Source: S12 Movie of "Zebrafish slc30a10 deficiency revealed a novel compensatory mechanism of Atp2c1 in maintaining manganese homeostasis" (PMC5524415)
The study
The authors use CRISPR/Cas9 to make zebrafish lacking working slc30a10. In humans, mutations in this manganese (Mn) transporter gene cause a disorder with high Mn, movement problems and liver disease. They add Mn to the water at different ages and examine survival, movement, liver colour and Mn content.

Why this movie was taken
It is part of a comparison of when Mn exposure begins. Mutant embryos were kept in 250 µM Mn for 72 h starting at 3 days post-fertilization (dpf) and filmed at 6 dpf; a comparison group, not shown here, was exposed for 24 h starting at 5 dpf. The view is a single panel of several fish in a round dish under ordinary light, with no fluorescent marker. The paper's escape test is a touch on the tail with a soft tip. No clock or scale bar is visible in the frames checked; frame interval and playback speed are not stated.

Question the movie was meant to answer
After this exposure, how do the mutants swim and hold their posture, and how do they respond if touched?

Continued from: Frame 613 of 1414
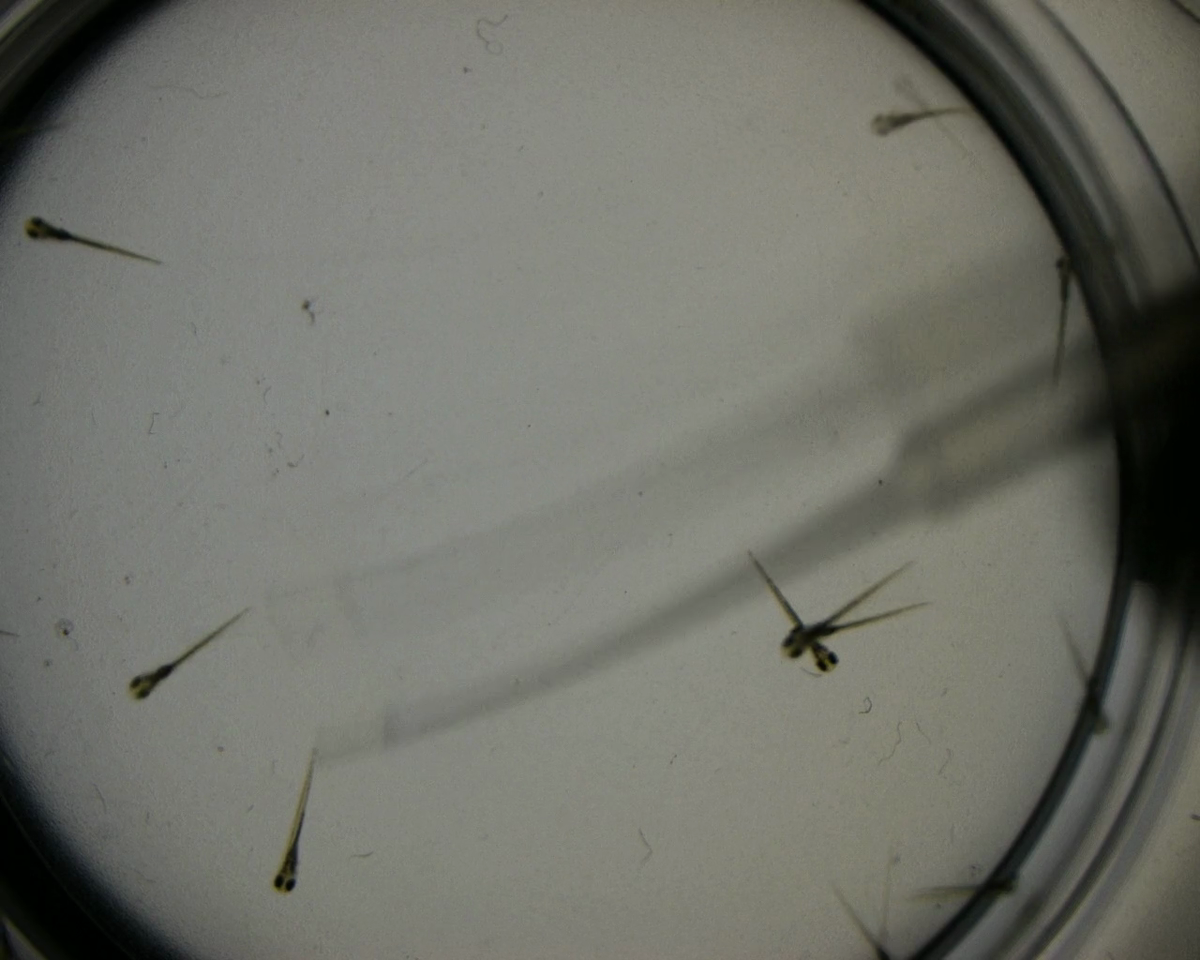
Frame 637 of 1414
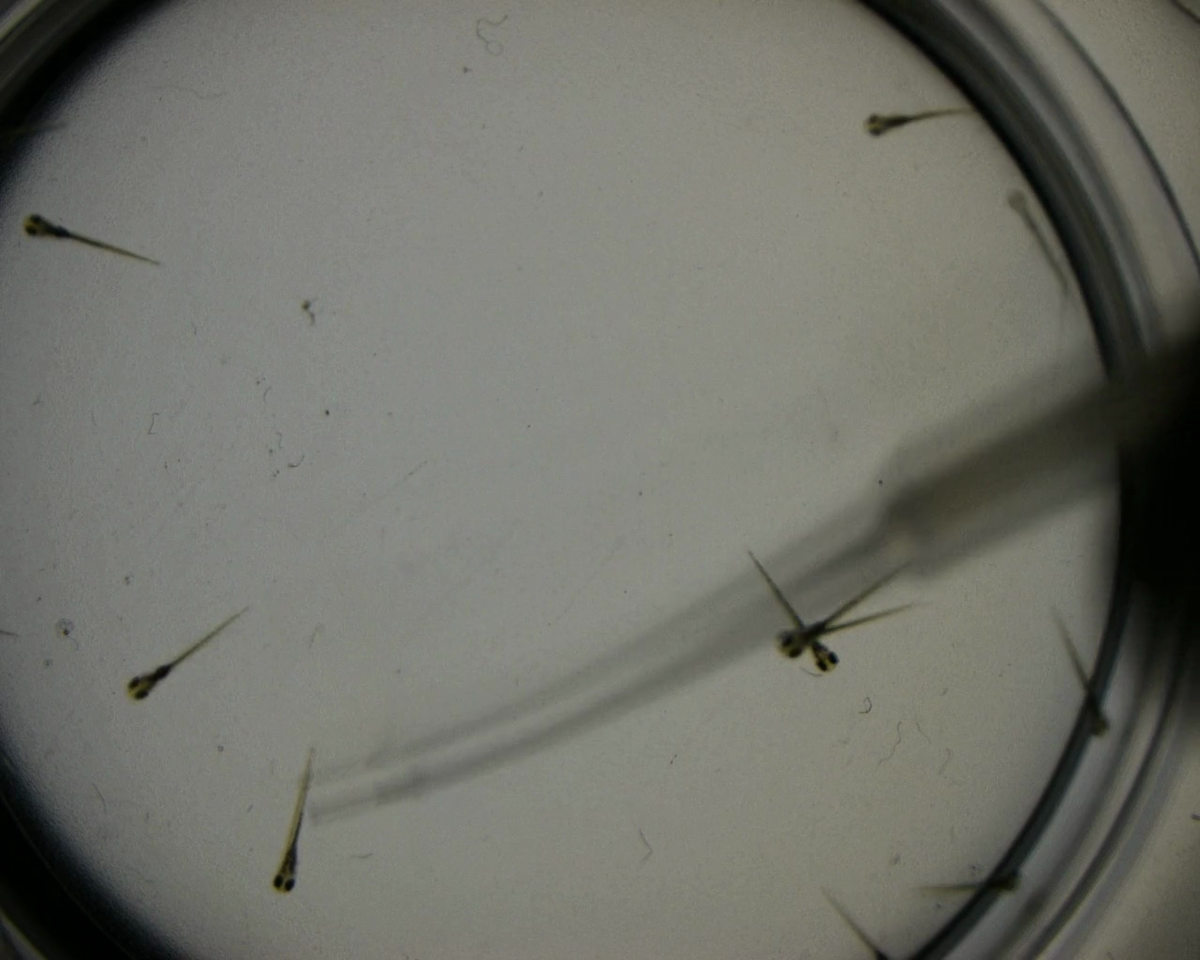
The third larva has not started an escape: its head, tail and upright posture stay where they were while the tip crosses the end of its tail and then moves alongside the mid-tail. The tip overlies the tail more convincingly than it did when the first larva was retested, but depth is still unknown. As with the second larva, which fled only after a delay, a weak touch or a threshold raised by Mn would look the same at this stage.

The larva beside the dark shadow, which had been resting at its new heading, angles away from the wall and swims forward about half a body length. Nothing visibly touches it. The handle moving close by may have triggered this swim through vision or flow-sensing hair cells, though a spontaneous bout is possible.

The three larvae with heads together do not react even as the shaft passes over their tails, so a nearby moving object is not reliably enough to start swimming. The larva that turned near the far wall has settled straight.

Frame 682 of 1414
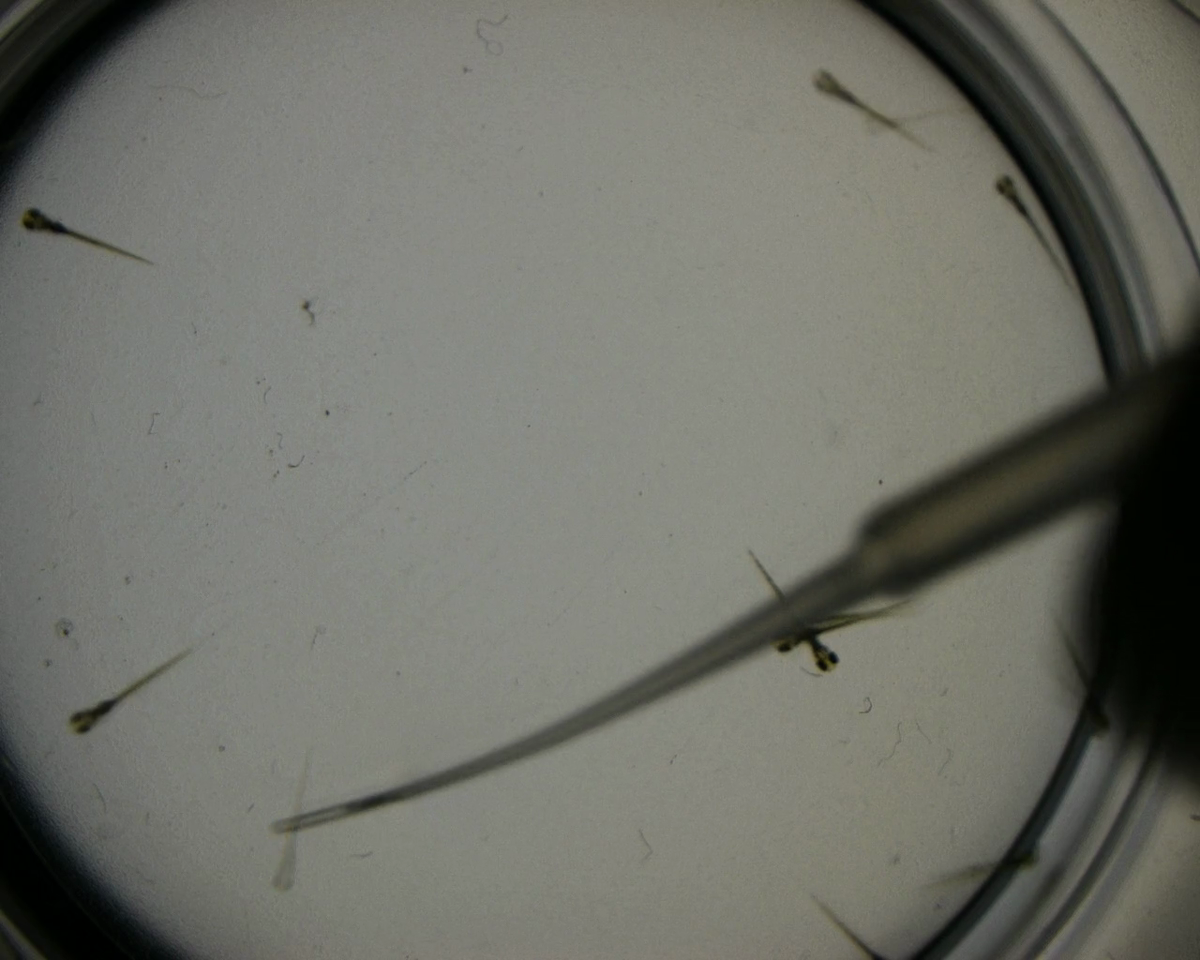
The third larva now leaves its resting place, so tail stimulation can probably still recruit its swimming circuit. It holds still while the tip settles over its tail, then vanishes from that spot as the tip pushes farther across, leaving only a faint blended copy. I cannot find its new position; its head pointed toward the nearby edge of the view, so it may have swum out of frame. As with the second larva, stillness followed by abrupt departure fits a stimulus that only later reached threshold, but neither contact force nor reaction time can be read.

Earlier, the first probed larva, which had stayed still when retested, glides forward about half a body length and stops straight. With the tip no longer at its tail, flow, vision or a spontaneous bout could explain this. A larva near the far wall later turns and advances untouched. In the group of three, one tail swings toward a neighbour's as the shaft shifts overhead, which may be an active turn or a passive push; the group does not disperse.

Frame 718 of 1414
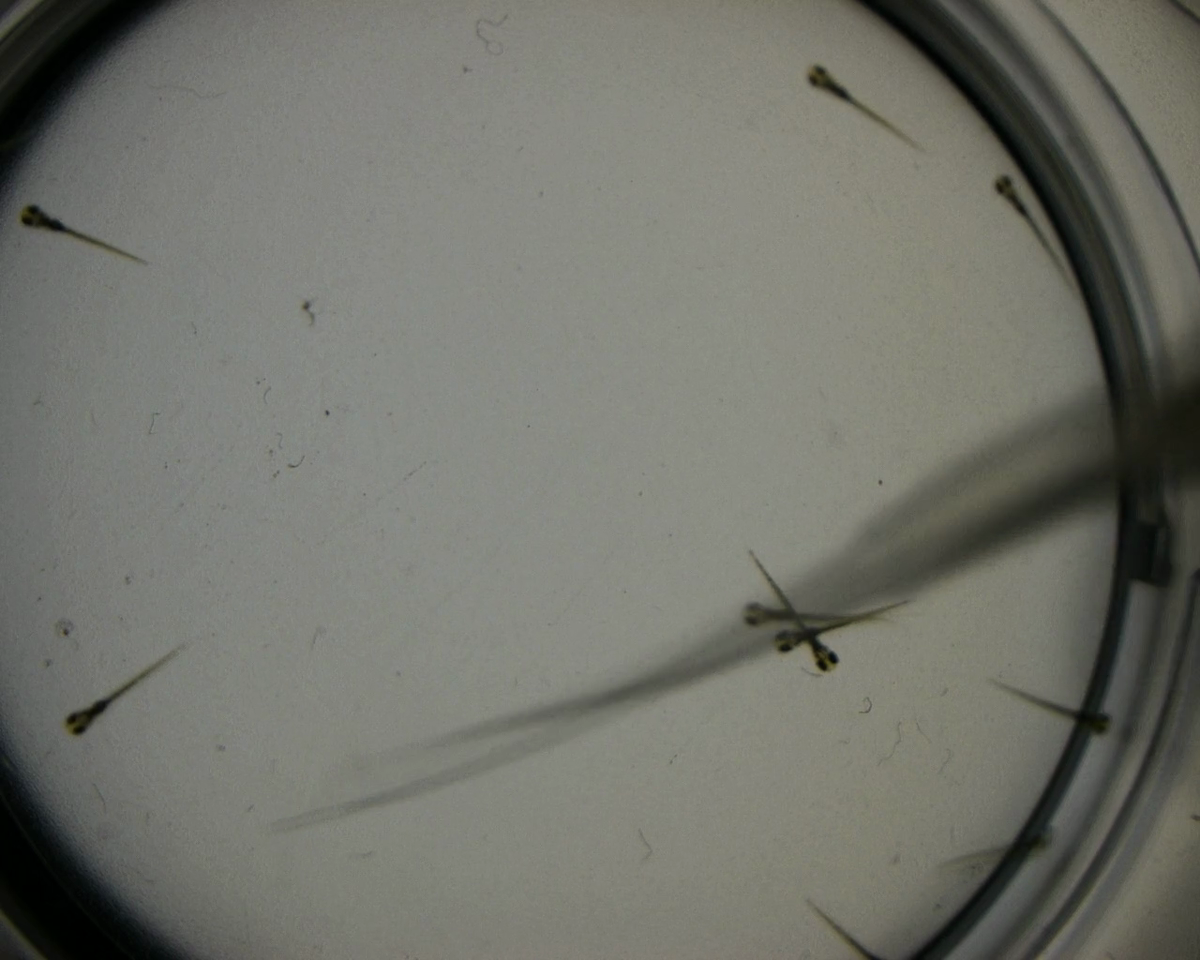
The mutants mostly rest as the probe lifts away, so neither its presence nor its withdrawal sets off a general burst of swimming. The third larva's old position fades almost completely and no larva reappears nearby, which supports a real departure. Its flight probably took it out of view, so its distance and final posture remain unknown.

One larva at the wall, beside the dark handle, swings its body to a new angle while its head stays almost in place. It does this before the handle withdraws, then rests straight. Turning on the spot needs stronger muscle contraction on one side, so brainstem turning commands and spinal circuits probably still work in this fish. Nothing visibly touches it; the nearby handle, water flow or a spontaneous bout could be the trigger.

The group of three stays together, but as the shaft clears, one member proves to have moved forward by about a third of a body length, so that its head now stands apart from the other two. It may have made a small swim under the shaft or been dragged by it; the shaft hid the moment. The larva that turned near the far wall now rests straight, with no sign of repeated or uncontrolled bending.

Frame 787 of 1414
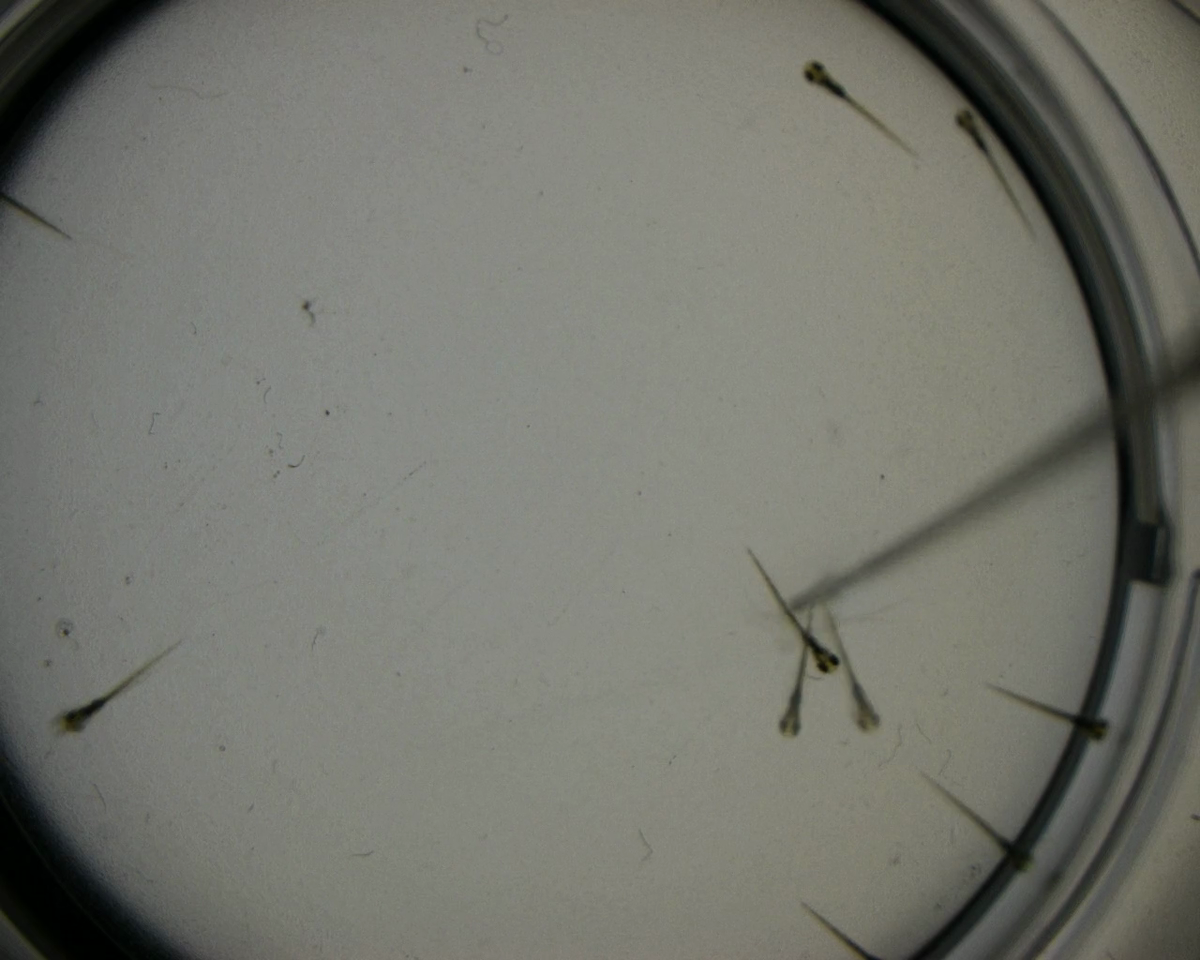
Two of the three clustered mutants now break away together, so a sudden local stimulus can still drive turning and forward swimming in these fish. They stay still as the tip approaches. Once it settles among their bodies, both swing through a right angle or more, travel just under a body length and rest straight, heads pointing away from the tip. Touch-sensing neurons in the skin feeding the escape circuit fit best; flow, or one larva bumping the other, could explain the near-simultaneous departure. Their earlier quiet under the passing shaft therefore probably reflected a weak stimulus rather than lost responsiveness.

The remaining clustered larva keeps its place and heading even with the tip over its mid-tail. Missed contact or a raised threshold remain possible.

Elsewhere, one larva advances along the wall well before the pair moves, probably a spontaneous bout. The second probed larva, far across the dish, swims forward partly out of view at about the moment the pair first stirs, and another swings its tail at the wall close in time to the flight. Coincident bouts or a disturbance carried through the water could explain these two.

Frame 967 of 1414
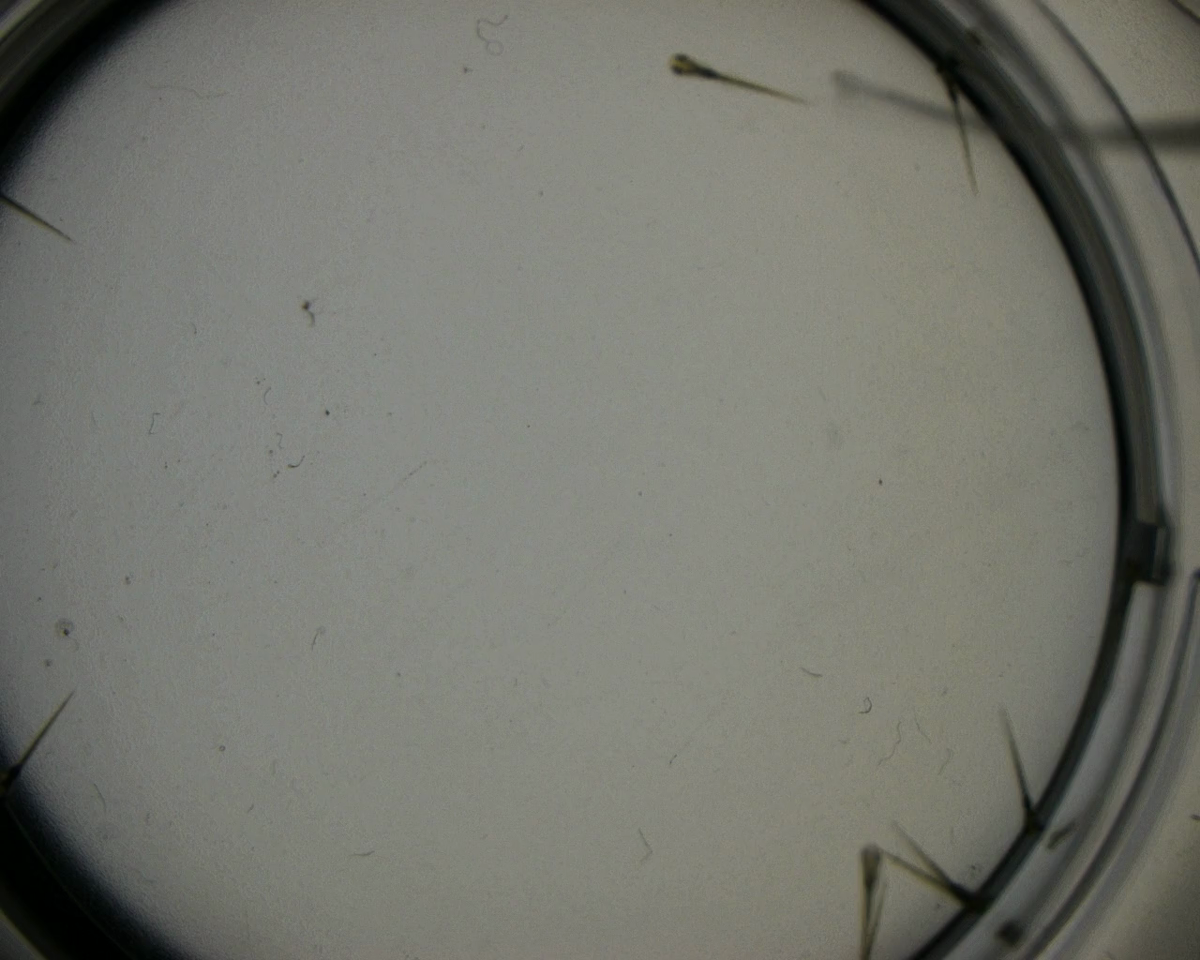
The last clustered larva now leaves too, so its earlier stillness was a delayed or missed response, not a lost ability to swim. It stays straight while the tip remains over its tail and its two former neighbours swim off again. It then darts away: its blended body is caught in an S-shaped curve, as alternating left and right tail bends would produce, and it covers nearly two body lengths before resting straight with its head at the nearby wall. Touch neurons finally driving the brainstem and spinal escape circuit fit best, and the curve shows that spinal alternation still works; a spontaneous bout is possible.

When the pair moves, wall larvae on both sides of the dish also change position. A shared vibration or water movement sensed by the inner ear or lateral line could explain this timing, as could coincident bouts. Several mutants finish with heads against the wall, perhaps because each bout ends there.

A free-swimming larva turns and advances in small steps before the probe approaches, then moves about a third of a body length as the tip arrives behind its tail. Touch, flow or a spontaneous bout could explain that last step. It remains straight and upright.

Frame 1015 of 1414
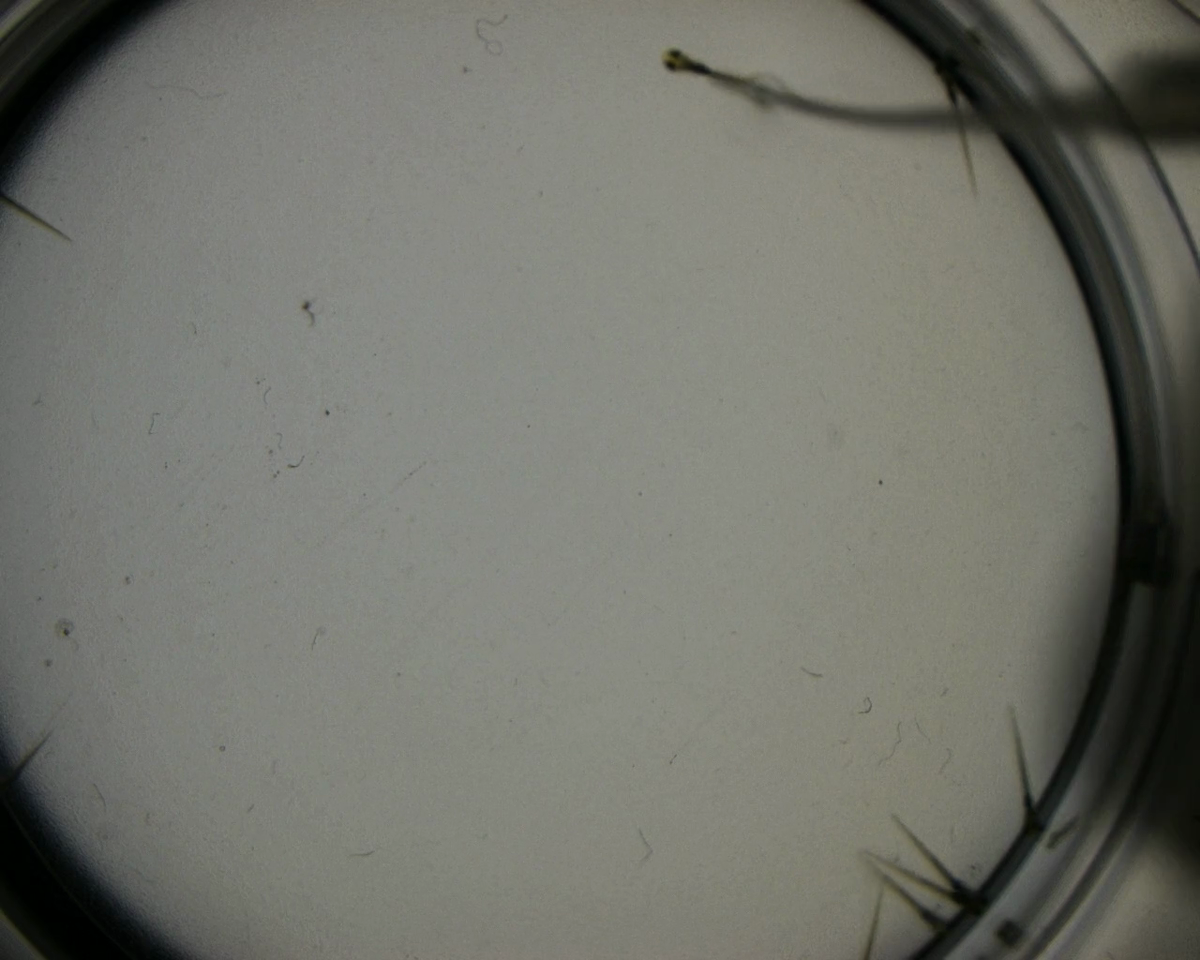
The free-swimming larva does not swim away, although the probe now covers its rear tail and pushes toward the trunk. Its head shifts by only a small fraction of a body length, so the tip may be nudging it passively, and its trunk stays straight and upright with both eyes visible. Slow pressure, missed contact or a threshold raised by Mn could each explain the stillness. Earlier fish waited similarly before leaving, so this is not yet a failed escape.

Away from the tip, one mutant in the wall group turns from its outlying position and ends with its head among the others at the wall. On the opposite side, another slips farther forward, leaving only its tail in view. Neither is near the probe; spontaneous bouts are likely, though water-borne disturbance is possible. The larva directly beneath the shaft stays still, as does one beside the growing dark shadow, so these nearby cues again do not reliably start swimming.

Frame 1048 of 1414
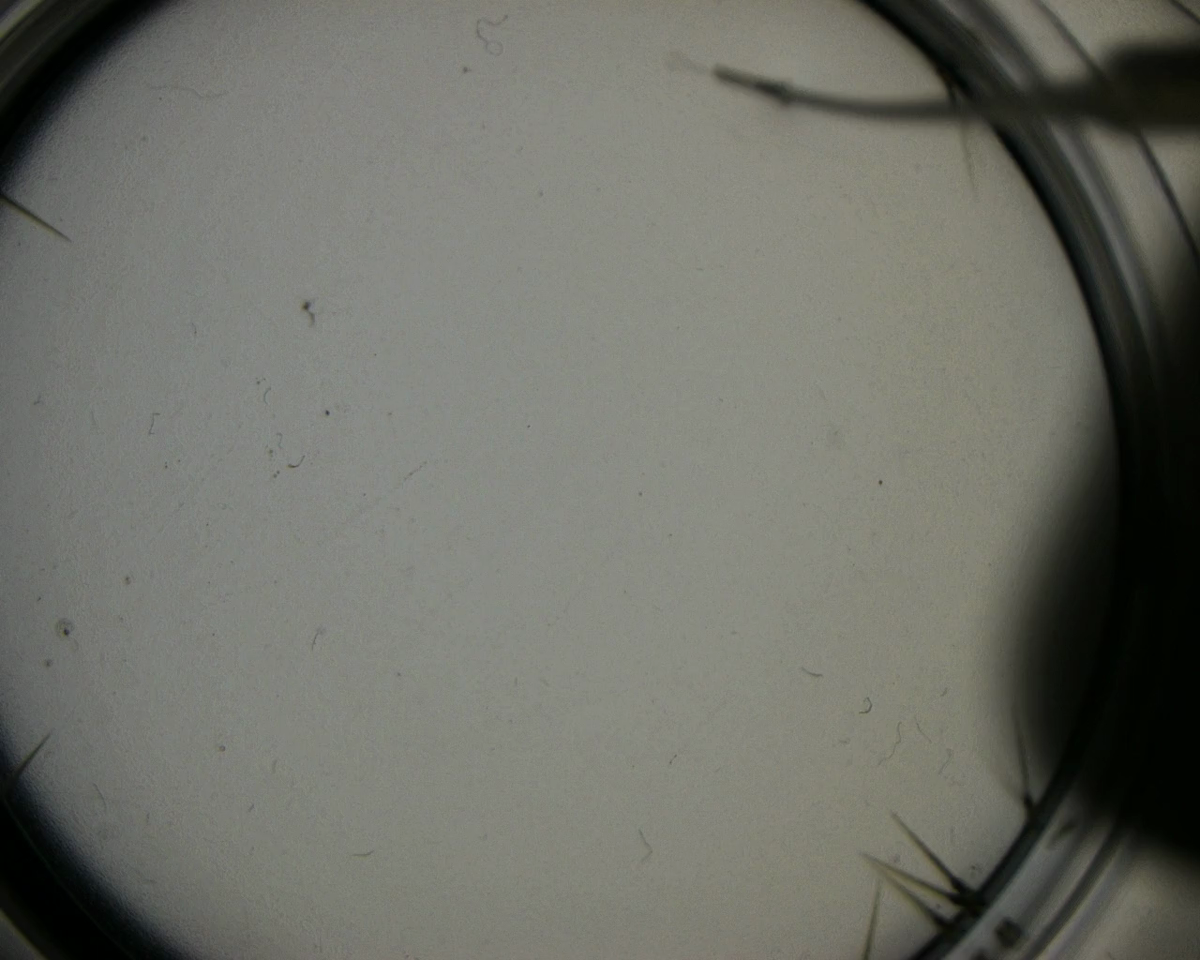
The free-swimming larva now escapes from under the probe, so its earlier stillness was a delay before a response and not a lost reflex. Its head and trunk turn pale in place early in this interval while the tip barely advances, and only a fading blended copy remains. The departure was therefore abrupt, not a slow push by the tip. Tail touch neurons finally driving the brainstem and spinal escape circuit fit best, though a spontaneous bout is possible. The larva is not found elsewhere in the dish; its head pointed toward the nearby edge of view, so it probably swam out of frame, leaving distance and posture unknown.

At the very end, two wall larvae begin to move together. The tail of the one beneath the shaft pales, its head hidden, so a turn cannot yet be told from a departure. The one beside the spreading shadow starts to turn: a faint, curved second copy of its tail appears next to the old one. Their shared timing hints at a common cue, such as a vibration from the probe or the growing darkness, though chance is possible. The wall group and the opposite-wall fish stay still, so the escape did not rouse them.

